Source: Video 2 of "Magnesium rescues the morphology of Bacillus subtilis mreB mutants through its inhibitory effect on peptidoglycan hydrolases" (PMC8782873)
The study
The authors compare wild-type B. subtilis with a mutant lacking the actin-like protein MreB, with and without extra magnesium, to study how synthesis and degradation of the peptidoglycan cell wall relate to cell shape.

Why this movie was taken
It is the wild-type pulse-chase, to be compared with the mutant. Exponentially growing cells were stained for 20 min with 1 mM TDL (TAMRA D-lysine), a red fluorescent D-amino acid that transpeptidases build into peptidoglycan, then rinsed and grown in dye-free LB without added magnesium in a microfluidics device. TDL seen during the chase therefore marks wall labelled before rinsing; both new wall insertion and enzymes acting on the wall can affect it. Left: phase contrast (cell outlines). Right: TDL epifluorescence of the same field, in grey. Images every 5 min; the first frame is 0 min after rinsing. The legend gives 60 min of growth, but the file has 19 frames, so the total duration is unsure. Scale bars 2 µm.

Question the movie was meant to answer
What happens to the labelled wall over time as wild-type cells grow, and does it differ between parts of the cell?

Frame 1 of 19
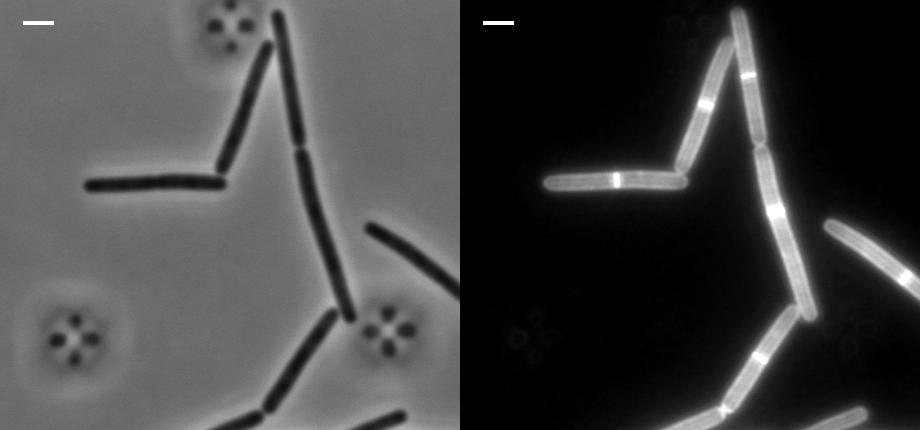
These are wild-type Bacillus subtilis rods, some still joined end to end, each enclosed in a thick peptidoglycan wall that holds turgor pressure and sets its shape. From other work, the sidewall elongates as MreB-associated synthases moving around the circumference, together with class A penicillin-binding proteins, insert new material at the inner face (PMC11208587), while older layers move outward. LytE or CwlO must cut bonds so that the wall can expand, but shedding of old wall depends on other autolysins, including LytC and LytD (PMC10653849). FtsZ directs a separate synthesis machine that builds the septum, which is later split into two poles that are thought to be fairly inert (PMC7078482).

At 0 min of chase, TDL marks the wall where transpeptidases were active in the 20 min pulse. The whole cylinder is labelled fairly evenly, as expected for dispersed insertion, and the poles are labelled too. Nearly every fully visible rod also carries an intense band near its middle, with little or no constriction in phase contrast, so division sites were probably already concentrating synthesis there. Band widths differ, perhaps reflecting septal stage.

The chase tests which of this wall persists. Dilution by unlabelled insertion, autolysin release, and removal of the terminal D-amino acid by carboxypeptidases could all lower TDL, as could bleaching.

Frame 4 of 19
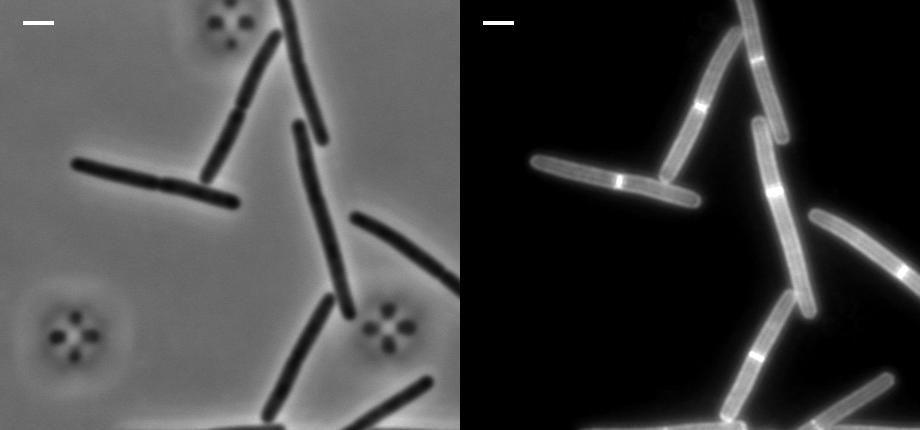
The rods keep elongating by spreading new, unlabelled peptidoglycan throughout the cylinder. Fully visible cells lengthen by roughly 10 to 30% in about 15 min at near-constant width, while TDL fades along the whole sidewall and no dark growth zone opens. This supports dispersed insertion. Stretching the label over a longer wall accounts for the fading: sidewall TDL summed over each cell stays within about 5% of its starting value. Old wall is therefore still being kept, and neither autolysin shedding nor bleaching is appreciable yet, perhaps because labelled layers must first be displaced outward. Even the fastest rods would need about 40 min to double, against about 20 min for wild type in LB at 37 °C (PMC10653849), so the cells are probably recovering from staining and loading.

The division-site bands remain intense and compact. Wall built into a septum is probably not stretched apart by elongation, though the bands are near display saturation, which could hide some loss. Two banded cells now show a gap or notch in phase contrast exactly at the band, confirming that these are division sites; neither band has yet split into two poles.

One older end-to-end junction has come apart, and its cells slide past each other, each keeping a TDL-outlined pole. Autolysins probably cut the last shared wall there.

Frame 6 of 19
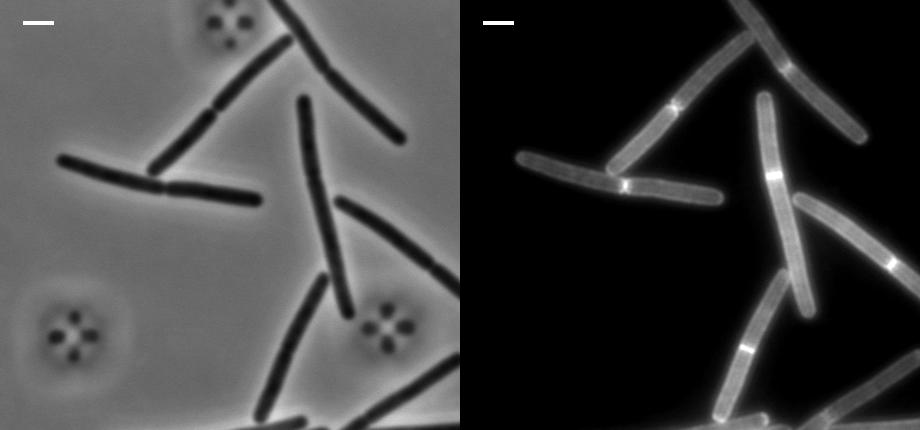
Division has moved from building septa to splitting them. In the upper three constricted pairs, the TDL band has pinched or flared from a flat bar toward an X- or Y-shaped figure, with a gap at the same place in phase contrast. Autolysins are probably cutting the septum from its outer edge, so turgor can round the freed wall into new poles, but the daughters remain joined. Other cells still carry straight, compact bands.

Sidewall fading now differs clearly between cells and follows growth. The central and lowest cells lengthened by only about 8 to 18% in 10 min and kept nearly all their summed sidewall TDL, whereas the horizontal pair grew by nearly a quarter and lost 10 to 20% of its total on top of dilution. In the upper left pair, the faster-growing daughter is also the dimmer one and has lost more. These fast growers are now about one and a half times their starting length, so shedding of old sidewall has probably begun in them first; uniform bleaching cannot explain the difference. Septal TDL is broadening into the new poles and stands out more as the adjoining cylinder dims. Older poles dim slightly less than the cylinder in the horizontal pair, but in other cells they are not yet clearly more stable.

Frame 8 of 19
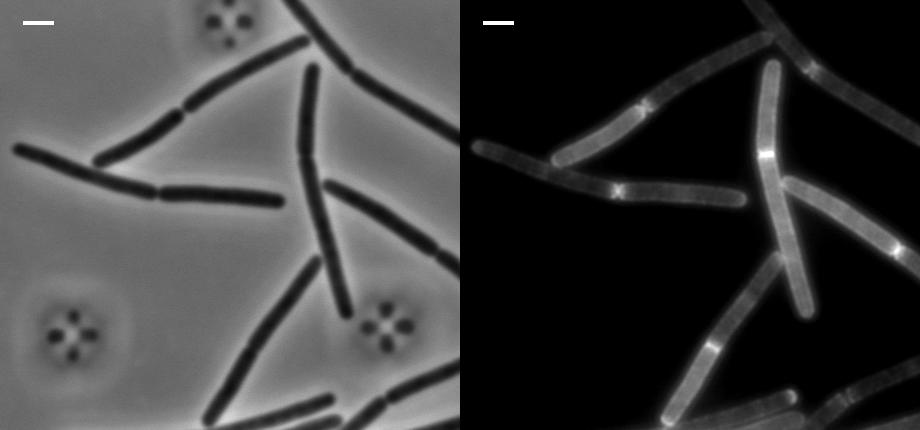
The fast and slow growers are diverging, even between sisters sharing a septum. In the lowest pair, the upper daughter lengthened by roughly 35% in 10 min and its sidewall TDL dropped sharply, while its sister grew by about 15% and stayed bright. The brightness step lies at the septum, so the two probably already regulate growth separately. The horizontal pair also grew by at least 30% and is now faint, whereas the central pair grew about 15% and remains bright. In the faintest cylinders the loss looks greater than lengthening alone would dilute, suggesting autolysins also shed old wall, and the remaining label is slightly patchy.

Splitting continues: the right-hand pair's band has pinched into a forked figure with a clear phase-contrast gap, and the lowest pair's bar is beginning to flare at its edges. In earlier-splitting pairs the figure is dimmer, probably partly because septal wall is spreading over two curved poles. New and old poles still outlast the adjoining sidewall.

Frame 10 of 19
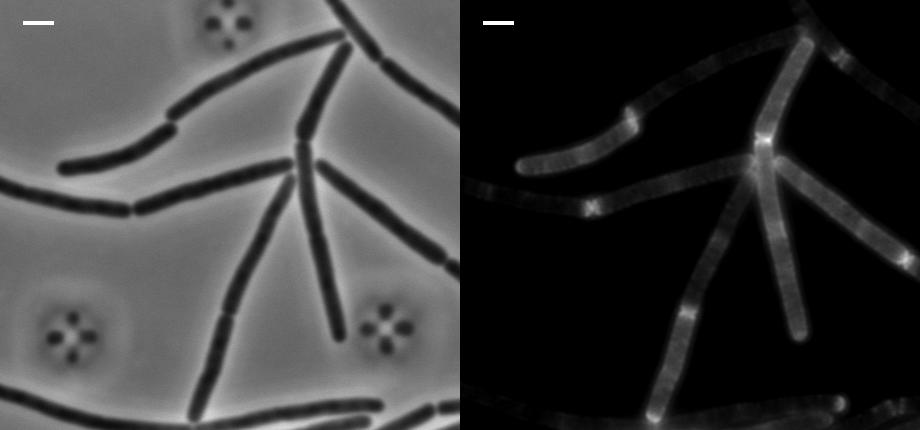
The slower cells are speeding up and have begun to lose old sidewall. In the lowest pair, the bright lower daughter lengthened by about a quarter in 10 min, still behind its sister's third or more, yet its summed sidewall TDL, almost constant until now, fell by about a third. The central daughters lost a similar share while lengthening by about a fifth. All have now grown roughly 1.6- to 1.8-fold since rinsing, close to the extension at which faster cells showed the same loss 10 min earlier. The earlier divergence therefore looks like a delay paced by growth, as expected if labelled layers must be displaced outward before autolysins release them. The horizontal pair's split septum keeps its summed TDL meanwhile, so bleaching cannot explain the loss.

The lower central cell now has a TDL band near mid-length, with dimmer wall toward the free pole. Its sidewall was even there for the first 25 min, so the pulse did not mark a septum at this site; the band appears because the wall around it fades. Faint mid-length bands in neighbouring cells are probably also sidewall that is growing or turning over less, perhaps where division is being prepared.

The upper left pair has slipped out of line at its junction, its poles still touching, as probably happens when autolysins leave only a partial wall link. Its longer daughter's cylinder is nearly unlabelled, while the horizontal pair's X-shaped new poles and several older poles retain TDL, strengthening the evidence for stable polar wall.

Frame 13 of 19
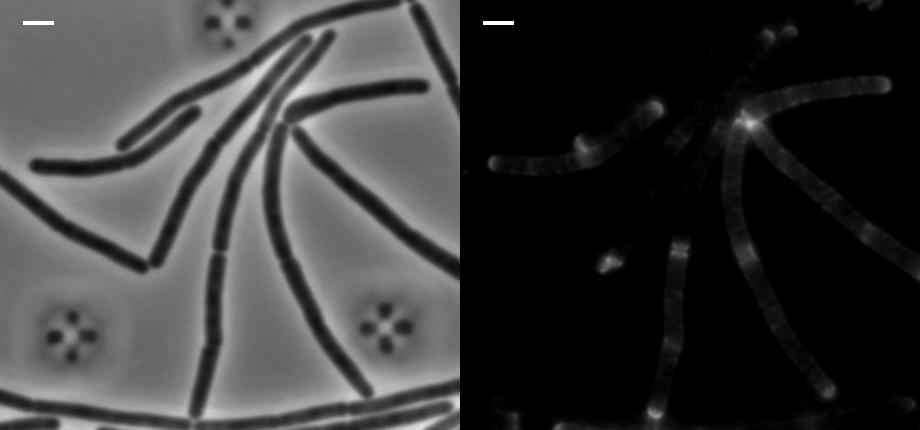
Fast-growing cells have now replaced nearly all their labelled sidewall while keeping labelled poles. The right-hand cell of the former horizontal pair and the upper daughter of the lowest pair lengthened by roughly 55 to 70% in 15 min. Dilution alone should leave more than half their sidewall TDL, yet only faint patches remain, so autolysins probably shed much of it. Their free poles still show as bright caps, and the folded pair's joined new poles as a bright spot between almost dark cylinders. The slower upper central cell grew by about a third and keeps more label.

In the lowest pair, the septal bar has resolved into two parallel bands flanking the phase-contrast gap, so each daughter inherits labelled septal wall as a pole. The upper left sisters have separated and overlap, each keeping a TDL-marked new pole. A slight notch now lies at the lower central cell's mid-length band, which is about three times as bright as the cylinder beside it. This supports a new septum there, with the sidewall around it spared from turnover.

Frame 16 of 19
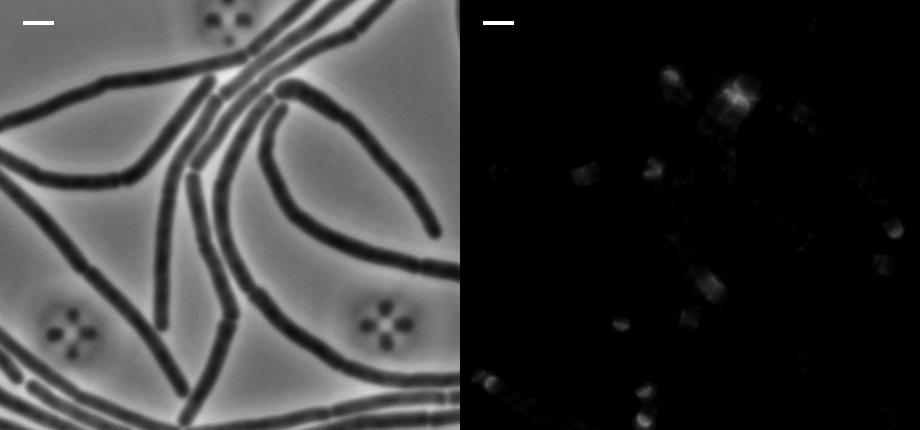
The slower cells have now caught up in wall turnover. The lower daughter of the lowest pair and the upper central cell lengthened by roughly 45 to 60% in 15 min, a doubling time of about 25 min, and their cylinders lost most of their remaining TDL, as did the lower central cell's. This supports a delayed shedding of old sidewall rather than a lasting difference, although residual label may lie below the display floor.

What survives is mostly polar. The folded pair's sisters have come apart, each keeping a TDL cap, and the labelled new poles of the lowest pair and the central cluster also persist, although dimmer.

Short, fainter bands also remain at or beside new mid-length notches, including the lower central cell's septum and the lowest daughter's kink. The earlier mid-length bands now look like future division sites. They were absent early in the chase, so the septa themselves were not pulse-labelled. Probably the wall there was spared as elongation gave way to septation, perhaps escaping some autolysin action.

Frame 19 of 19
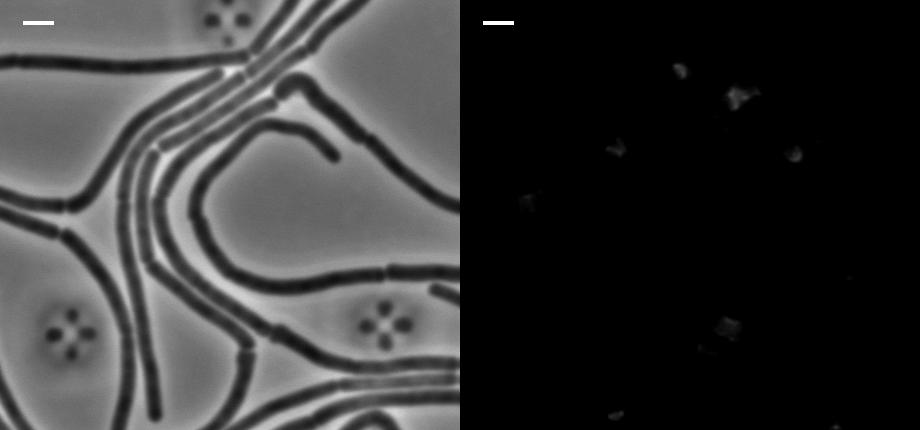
The old sidewall is now essentially gone, and the surviving label lies at poles and, in places, at new division sites. The lower central cell, still between its two septa, lengthened by about 60% in 15 min at near-constant width, a doubling time of about 23 min, so dispersed insertion continues at full speed, and its cylinder shows no detectable TDL. The bright spot in the central cluster proves to be several poles pressed together: as the curved cell slides away, its free pole carries off its own TDL cap.

The newer division sites differ. The lower central cell's mid-length septum keeps a short band about as bright as the lowest pair's split poles, and the upper left junction keeps a fainter one. In the upper right cell and the curved cell, the faint bands at the notches have almost vanished, although clear phase-contrast gaps now lie there. These septa were probably built after rinsing, and the label beside them is old sidewall. Sites that stopped elongating earlier may have stranded more of it next to the future poles.

Polar caps are dimming too, their brightest points falling by roughly 20 to 35% in 15 min, through trimming of the D-amino acid, slow turnover or some bleaching. Wild-type poles are therefore much more stable than sidewall, but not shown to be completely inert.

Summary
Wild-type *B. subtilis* rods elongate by inserting new peptidoglycan throughout the cylinder, and they divide by building septa that are split into poles. At 0 min, TDL marked sidewalls, poles and strong mid-cell bands. By 15 min, cells had lengthened about 10–30% at near-constant width, and the sidewall dimmed only as much as this stretching predicts, without a dark growth zone. From 25 min, septal bands pinched into X or Y shapes as septa split, probably by autolysins, and the fastest growers began losing sidewall label. At 35 min, neighbours and even sisters differed in growth and loss; by 45 min slower cells were speeding up and losing label too. By 60 min, the fastest cells kept only traces of sidewall TDL but had bright poles, and split septa had passed labelled wall to both daughters. Slower cells followed by 75 min. At 90 min, dim poles remained, with short bands at a few new division sites. Times assume 5 min per frame. The late doubling time of about 20–25 min fits this; 60 min for the whole file would require about 15 min or less.

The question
Old sidewall is lost almost completely during growth, whereas wall labelled at septa, and the poles made from it, lasts much longer. The movie answers clearly that regions differ: frame 10 shows faded sidewalls beside bright septal wall, frame 13 dark cylinders with bright poles, and frame 19 mostly polar label. Loss has two stages. At first the label per cell is constant and only diluted. After a cell has lengthened about 1.4- to 1.6-fold, its total falls, to about 55–65% at 1.8- to 1.9-fold length and a fifth to a third at about 2.6-fold, which points to shedding. Septal label kept its summed signal to about 50 min, so bleaching is a minor cause until then. Carboxypeptidase trimming and the display floor were not separated. Polar wall later dimmed, so it is more stable but not shown to be inert. In the Δ*mreB* movie, much of the sidewall and septal TDL persists over 55 min while the cells bulge and lengthen far less.

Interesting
1. Sisters sharing a septum lost label at different times, but loss followed how far each had lengthened rather than the clock. Labelled layers probably have to be pushed outward before autolysins release them, so growth sets the lag. I am confident of the correlation, less of the mechanism. LytC and LytD are implicated in wall turnover (PMC10653849), so a *lytC lytD* mutant should elongate and dilute TDL with less loss per cell.

2. Mid-length bands (45–75 min) lay where notches formed later. They were absent for the first 25 min, so they are sidewall that escaped loss, not septa labelled in the pulse. I am confident of that, and moderately sure that early division-site activity protects this wall. Imaging FtsZ-GFP with TDL, then adding a second D-amino acid dye, would show which came first.

3. Older poles were labelled at 0 min, although poles are thought to be fairly inert. They may have formed recently, or transpeptidases may exchange D-amino acids there without growth. I am confident of the labelling, unsure of the cause. Lineage tracking before a short pulse would separate these, and a *dacA* mutant would test whether trimming dims the caps.

